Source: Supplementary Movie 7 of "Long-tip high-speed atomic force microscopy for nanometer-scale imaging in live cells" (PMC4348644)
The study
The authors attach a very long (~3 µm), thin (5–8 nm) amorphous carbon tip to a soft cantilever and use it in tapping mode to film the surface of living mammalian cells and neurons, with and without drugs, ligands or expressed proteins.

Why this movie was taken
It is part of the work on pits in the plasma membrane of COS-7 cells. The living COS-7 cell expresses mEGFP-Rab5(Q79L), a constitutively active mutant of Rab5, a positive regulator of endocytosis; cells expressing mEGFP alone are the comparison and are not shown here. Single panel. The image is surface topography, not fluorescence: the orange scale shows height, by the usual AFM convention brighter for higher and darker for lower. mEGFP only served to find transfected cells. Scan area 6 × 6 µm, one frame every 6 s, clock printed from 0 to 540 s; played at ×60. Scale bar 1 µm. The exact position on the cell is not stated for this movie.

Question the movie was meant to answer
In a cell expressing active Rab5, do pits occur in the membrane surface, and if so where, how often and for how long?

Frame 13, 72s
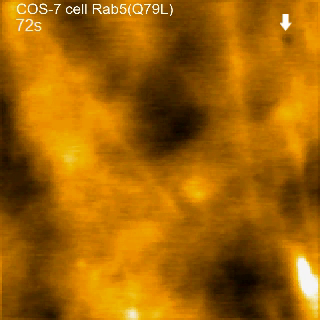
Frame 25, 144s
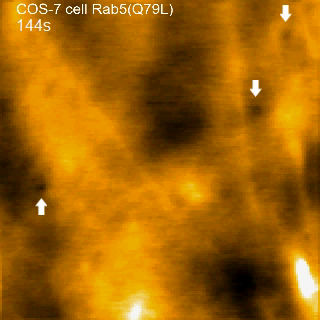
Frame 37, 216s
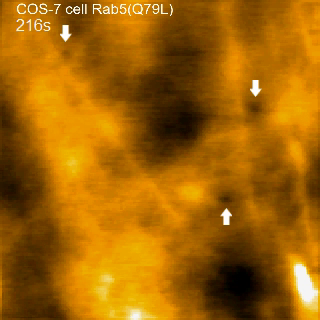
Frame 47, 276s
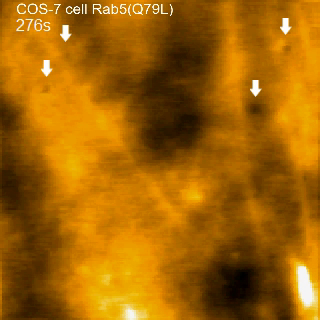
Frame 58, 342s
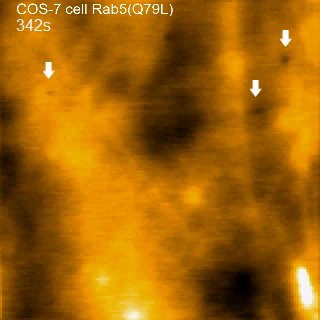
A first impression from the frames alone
Recurring pit sites travel while others stay anchored. Seen, by rough measurement: successive pits beside the low mound at 108, 168, 216 and 324 s lie progressively farther along one direction, away from the mound's flank toward the deep hollow by the tall protrusion. The total is about 0.35-0.4 µm, or roughly 0.1 µm per minute. Lower-band pits move a similar distance the same way between 90 and 228 s and then hold position. Far-ridge pits move the same way until about 336-342 s and are back near their start by 474-504 s. Over the same time the upper-band site and the long-lived pit beside the thin ridge shift little, so uniform scanner drift cannot explain it. Inference: a flowing cortical patch may carry the endocytic site or its retained coat, while other sites are pinned. Reopening 'at the same spot' may then mean the same spot on a moving cortex. The earlier notes treat these zones as stationary.

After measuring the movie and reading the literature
Recurring cell-surface pits reopen at shifted places
In one living cell, small membrane pits kept reopening within zones up to about half a micrometre wide, with most of the forward shift happening while they were closed, but whether the zones themselves are carried by a slow flow of the cell surface is untested.

What cannot be settled comes first. No fixed cell, actin or clathrin label exists here, so neither flow nor scanner creep can be tested directly, and the one test of surrounding texture recovered only half or less of injected shifts at the two key sites. One control result also goes against my reading, given below.

Seen: in one Rab5(Q79L) cell, pits at four recurring sites reopen at shifted places. The mound series moves 385 nm between 105 and 315 s, the lower band 350 nm by 228 s before holding, and the far site goes out about 22 px and returns. The first reader's figures were good. But the whole field drifts the same way by 9-14 px. Drift leaves residuals of 321 and 240 nm at the mound and lower band, and it turns the 'anchored' upper site into one that moves backwards over its surroundings. Only one of four sites is monotonic; a direction shared by the four is not shown (p=0.21), while some trend of any direction is borderline (p=0.047).

A carrying flow should move pits while open. Drift-corrected, 15 of 21 measurable episodes move against the claimed direction: far 8 of 8, lower 3 of 4, mound 2 of 4, upper 2 of 5. At the mound only +17 nm accrues while open against +301 nm while closed. So the far and lower sites speak against transport, the mound is undecided episode by episode, and asymmetric closure could bias all of these.

In the control cell, 3 of 3 multi-episode groups also reopen at shifted places, so mutant Rab5 is not needed. Yet at site B pits move in the same direction while open in 4 of 5 episodes, about 257 of 315 nm. That fits a travelling pit, and I have raised the flow rival accordingly.

Clustering was tested: 85% of 40 arrow-marked episodes have another within 244 nm, against 21% for uniform placement. This supports recurrent zones, though the uniform null ignores cell relief.

At the far site a swelling appears at about 276-318 s, before the largest step; Supplementary Fig 4b marks a closure cap then. The source plots recurrence as depth and gives no positions.

The nearest opened paper reports re-opening at 13-113 nm and cites hot spots about 400 nm wide. New here are longer series, 8 of 19 steps beyond 113 nm, and the open/closed split. The most likely account (about 60%) is new pit formation within such zones plus drift and reshaping; its mechanism is inferred.

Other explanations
1. Flowing cortical patch carrying some sites (about 20%). FOR: ordered mound series, early lower band, control site B. AGAINST: 15 of 21 episodes move the other way while open; texture moved only +5.7 px at the mound and +2.5 px at the lower band against about 20 px for pits. That texture test is weak: injected +10 and +15 px were recovered at 48-65%, -12 px at under 15%, so partial flow is not excluded. No actin or clathrin label.
2. Local shape change or caps displacing one persistent invagination (about 12%). FOR: far-site bump before the largest step. AGAINST: seen at 1 of 4 sites before a large step; the lower band also has a bump near 240 s but its pits then hold.
3. Scanner drift or creep alone (about 8%). FOR: shifts lie mainly along y, probably the slow-scan axis (inference); common drift is real. My earlier row-matched comparison does not exclude it for the outward leg: over 150-270 s the small upper-left depression moves about +7 px (its first point near noise) and the far site about +13; over 198-270 s, about +2 and +4. AGAINST: from 333 to 489 s the far site returns 22 px while the landmarks, including the thin tall ridge, continue the other way. No fixed-cell movie exists, so creep cannot be tested directly.

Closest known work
Nearest, opened: PMC5953504 (AFM with fluorescence, COS-7). Same: pits re-open near, not at, the closed position (13-113 nm, mean 52, n=8, gaps 10-70 s), linked to about 400-nm hot spots; lateral pit movement tracked and specimen drift estimated. Left as new: longer series (up to 8 episodes per site), larger steps (8 of 19 above 113 nm, up to 246 nm) and the open/closed split of displacement, in one Rab5(Q79L) cell.
PMC3298691 (Nunez, hotspots): not available; known only as cited in PMC5953504.
PMC10393992 (abstract only): asymmetric actin-driven pit closing; may explain motion while open.
PMC2731173 (abstract only): pits versus plaques.
Searches 23, 29 and 36 returned no paper on recurring pit sites carried by cortical flow.

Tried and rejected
Global phase correlation disagreed between top and bottom halves; replaced by patch median and landmarks. Texture flow with injected shifts under-recovered them; a check, its first run, returned nothing. Row-matched drift comparison withdrawn for the outward leg. The earlier statement that open mound pits go backwards is withdrawn: it left out frame 50, and with that frame the mound episodes split 2 of 4. Late lower-band pits (294-540 s) mix with rough texture. The last control A episodes (y about 159 px) were treated as a different site. Fixed-cell creep, actin or clathrin labels and drug tests cannot be run from these data.

